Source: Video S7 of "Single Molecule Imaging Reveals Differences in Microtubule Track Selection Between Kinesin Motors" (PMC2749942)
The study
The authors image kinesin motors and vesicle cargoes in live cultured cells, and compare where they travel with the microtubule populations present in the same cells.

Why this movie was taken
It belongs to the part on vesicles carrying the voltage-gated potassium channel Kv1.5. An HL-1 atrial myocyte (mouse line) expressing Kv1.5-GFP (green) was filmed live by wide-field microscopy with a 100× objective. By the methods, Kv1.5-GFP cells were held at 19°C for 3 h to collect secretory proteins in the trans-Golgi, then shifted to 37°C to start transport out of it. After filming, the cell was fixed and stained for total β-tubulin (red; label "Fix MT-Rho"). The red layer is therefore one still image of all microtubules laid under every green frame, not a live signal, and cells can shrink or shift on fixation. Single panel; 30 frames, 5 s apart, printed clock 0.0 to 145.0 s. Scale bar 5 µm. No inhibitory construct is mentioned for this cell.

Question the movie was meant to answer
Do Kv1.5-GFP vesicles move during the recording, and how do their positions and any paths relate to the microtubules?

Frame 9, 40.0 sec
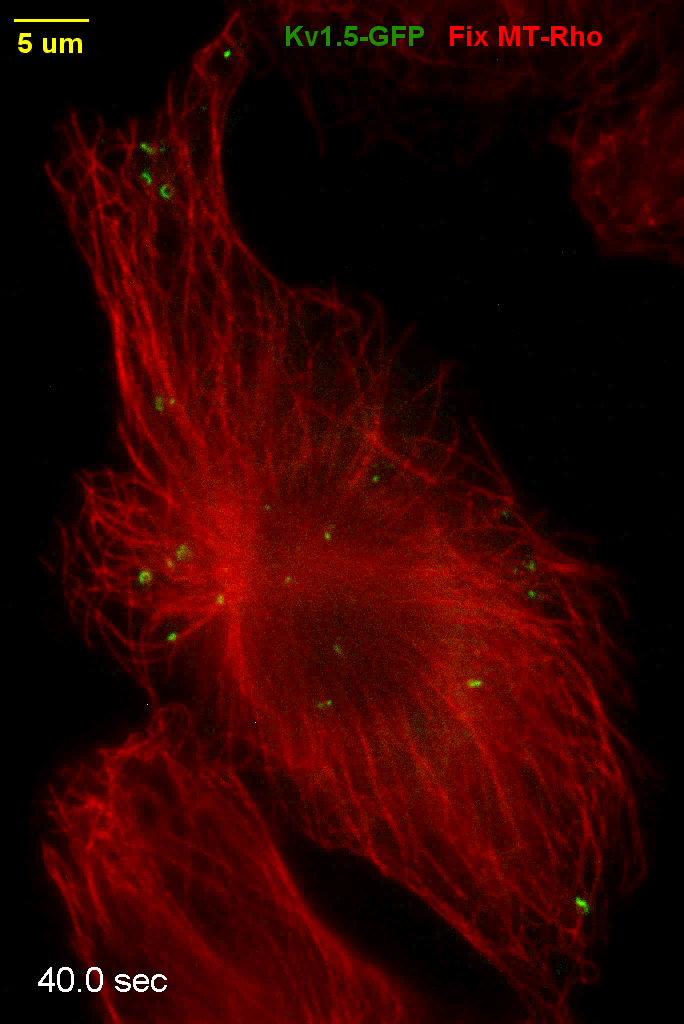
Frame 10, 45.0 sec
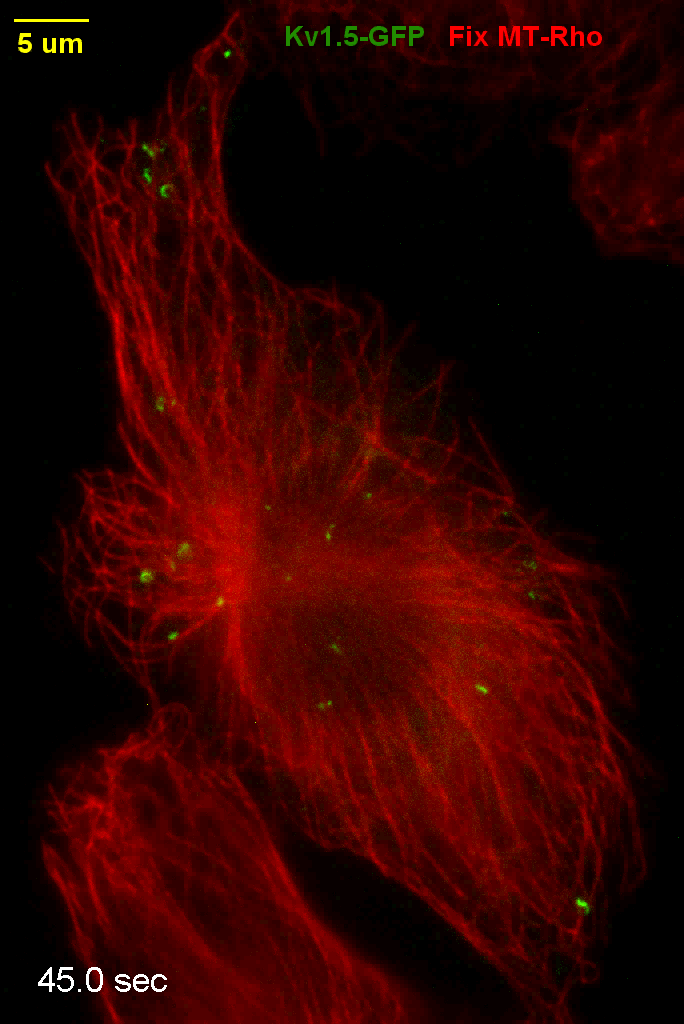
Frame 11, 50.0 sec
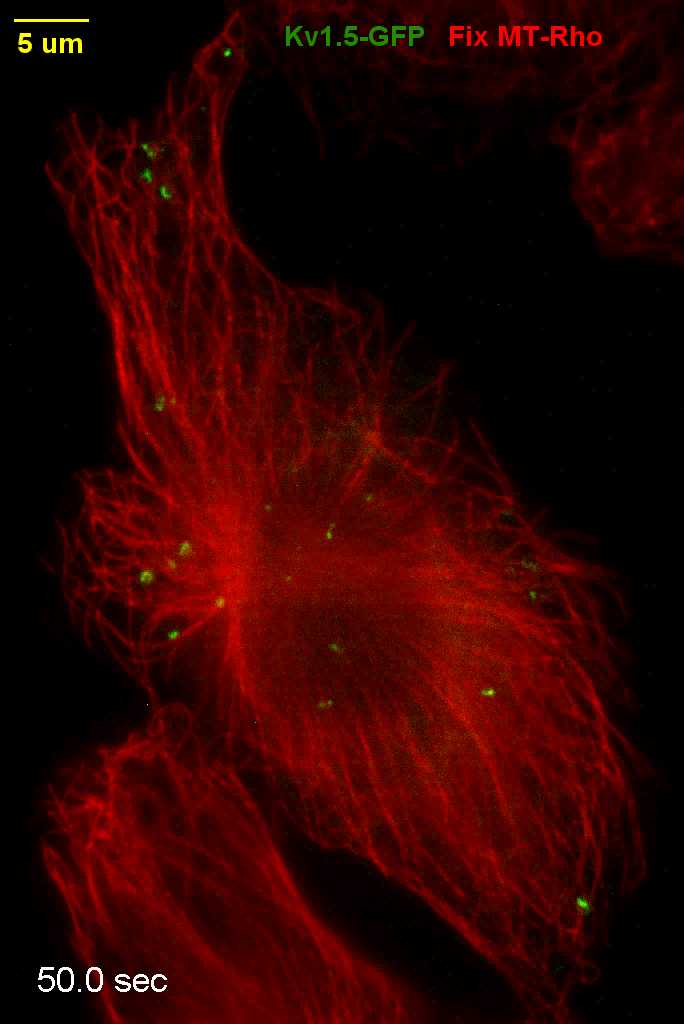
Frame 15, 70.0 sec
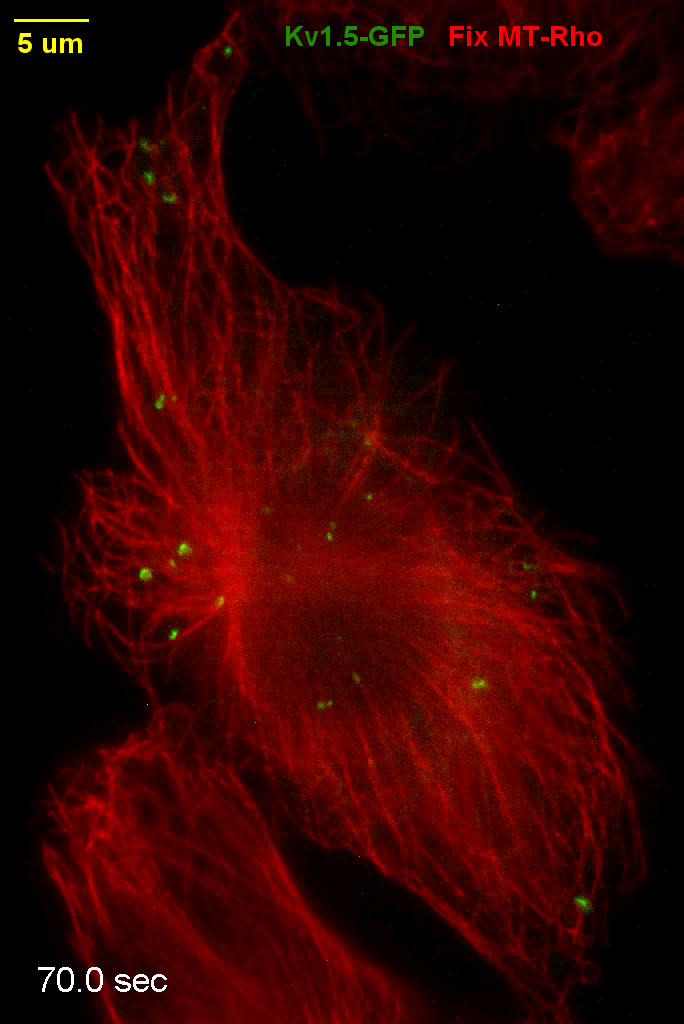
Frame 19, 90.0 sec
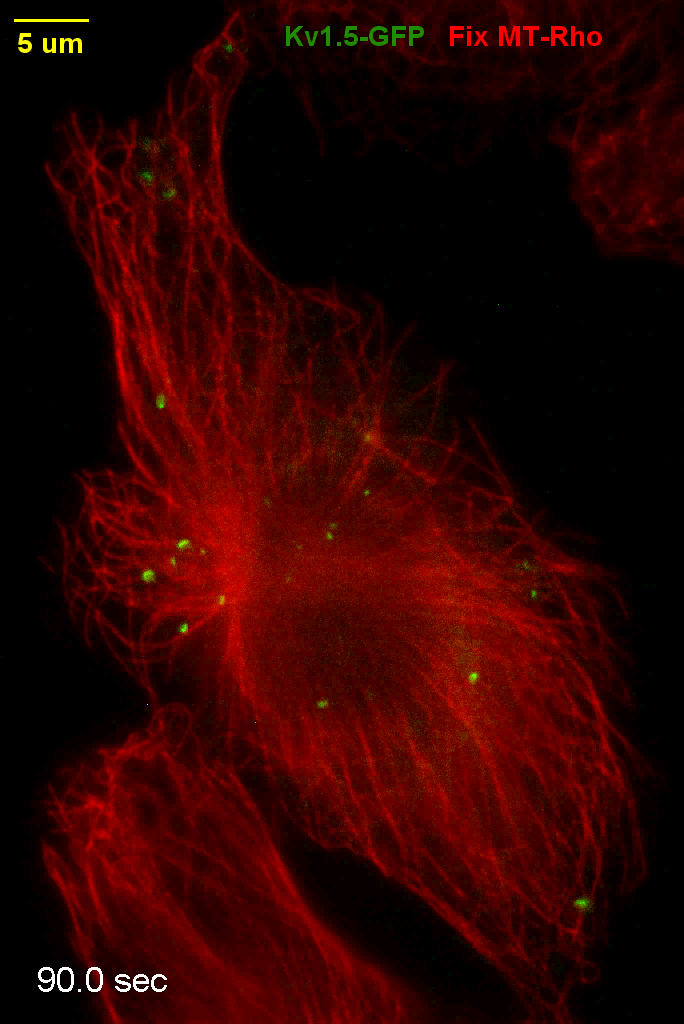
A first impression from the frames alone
The main carrier's second outward run appears to retrace the line of its first. Seen: the carrier goes outward to a turning point at 50 s, creeps back by about 90 s, then leaves again after 100 s. By eye, its positions at 105-110 s fall within a few tenths of a micron of the 45-55 s path and turning point, although this line crosses the prominent steep bundles obliquely. Inference: reuse of one oblique line is hard to explain by random drift. It suggests one particular track, perhaps a single or chemically distinct microtubule that total tubulin staining hides among the bundles, or a fixed tether axis. This bears directly on whether carriers choose a subset of microtubules. The return path seems slightly offset at its inner end, so outward and inward legs could use different tracks.

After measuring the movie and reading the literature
Vesicle backs up, then repeats its outward line
One vesicle carrying a heart potassium channel moved out, slid back about 1.4 µm, paused and set out again close to its old line, but a second vesicle in the same cell that also backed up left on a different line, so reuse of a track is seen in 1 of 2 vesicles and could be chance.

The question is whether a Kv1.5 vesicle that backs up leaves again along its old line. In 1 of 2 reversing carriers in this one cell it does, within error; in the other it does not.

The main carrier runs outward to a turning point at 50 s, goes back 1.4 µm, rests at 80-100 s, then moves 1.3 µm outward within 5 s and continues. Its second run lies 0.01-0.03 µm from the line of the first before correction. That closeness flatters. Parked spots scatter sideways by 0.20 µm between the two periods, and with drift and localization error included the offset could be anywhere from -0.27 to +0.63 µm. Only one sample of the second run lies strictly inside the first; the rest extend the line. The red layer does not move.

A random outward departure would match within 0.3 µm in 8-25% of trials using four points, and in 15-36% using the single overlapping point, for spreads of ±30 to ±90 degrees. The event was picked because it looked striking. Chance therefore stays open.

The second carrier is the useful comparison. It goes out 1.4 µm, returns, pauses and leaves again, but its second run points about 30 degrees away from the first and drifts up to 0.9 µm aside. So the method can see a failure to retrace, and retracing is not a rule here. In Video S6 the one VSVG carrier followed runs one way.

For the main carrier, staying on or rejoining one microtubule or bundle remains the simplest reading, at about 65%. That is inference. The compressed red layer shows no ridge under the path, although the same measurement finds a visible bundle. The published figure supports the authors' own assignment: Figure 7F is this cell and carrier, with an arrow to the 'microtubule that Kv1.5 vesicle moved on' close to the shared line. A tether is unlikely because the run passes the old turning point. A special chemical class of microtubule is untested in this cell and unnecessary.

Figure 7A draws other Kv1.5 tracks, some doubling back on nearly the same line, so the behaviour is plotted in the source though not discussed in the passages read. Figures S2, S6 and S7 do not test it. Reversal with retracing is already described for cargo in COS-7 cells (PMC10645962), and reversal or switching at crossings for endolysosomes (PMC5482975).

What is left is one modest example on one vesicle. The observation stands with wider error than first stated; the inference that carriers choose a particular kind of microtubule does not.

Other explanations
1. Chance, or a neighbouring near-parallel filament: about 28%. Rotating the second run about its start in a random direction, the share fitting within 0.2 µm over 105-120 s is 16% (±30 degrees of radial), 11% (±45), 5% (±90); within 0.3 µm 25%, 17%, 8%. Using only 105 s within 0.3 µm: 36%, 30%, 15%. With ±15 degrees the four-point match within 0.2 µm is under 1%, since the path is steeper than the cell radius assumed. One event, chosen by eye afterwards. The second carrier shows that a carrier can leave on another line.
2. Selection of a chemically distinct microtubule: under 3% as anything this movie can show; no stain here, and the paper finds 13.9±12.7% of Kv1.5 events on acetylated tubulin. The retrace itself does not require it.
3. Fixed tether or recoil: under 3%; the run passes the old turn by 1.8 µm and goes on to +5.0 µm.
4. A sliding or bending microtubule carrying the vesicle: about 4%; Figure S2 shows microtubules shifting while serving as tracks; untestable with fixed red.
5. Stage drift or splice as the cause of the motion: excluded; parked spots shift sideways 0.5 µm at most against micrometres of travel.
6. Different outward and inward tracks: not testable; inner offset is within drift and shape change.

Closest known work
Nearest: PMC10645962 (passages opened): COS-7 cargo tracking; a dimeric cargo stopped or jiggled at an obstacle, 'changed the direction of motion and retraced its path', more than once; backward motion is attributed to opposite motors on the same track or, less likely, another track. Same behaviour, far better time resolution; different cargo and cell. Left as new here: only one example on a Kv1.5 vesicle in an atrial myocyte line.
PMC2749942 (source, passages and figures opened): same carrier and line, assigned to a microtubule; the order in time is not described.
PMC5482975 (passage opened): endolysosomes pass, pause, switch or reverse at microtubule intersections, which covers the second carrier's different line.
PMC10662051 and PMC12937800 (abstract openings only): reversals without regulators; pauses as motor-engaged states.

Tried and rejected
Red ridge under the path: the profile finds the visible bundle (peak 24) but gives -0.9 and -3.7 on the two run lines, 40th and 24th percentile of random segments at similar angles; best within 0.35 µm is about 5.
Claim of agreement within 0.15-0.2 µm (first version of this report): withdrawn; all-spot drift scatter is larger.
Chance of 4-12%: holds only for a 0.15 µm tolerance and four points; 8-25% at 0.3 µm and 15-36% for the one overlapping sample (±30 to ±90 degrees).
Retracing as a general habit: rejected by the second carrier.
Separate return track: not separable from drift and shape change.
Automated S6 tracking: too crowded for retrace statistics.
A whole-cell relinking split the main carrier into two tracks and probably mislinked some spots, so I counted reversing carriers only after following the second one by eye and centroid; other small or dim reversals may be missed.

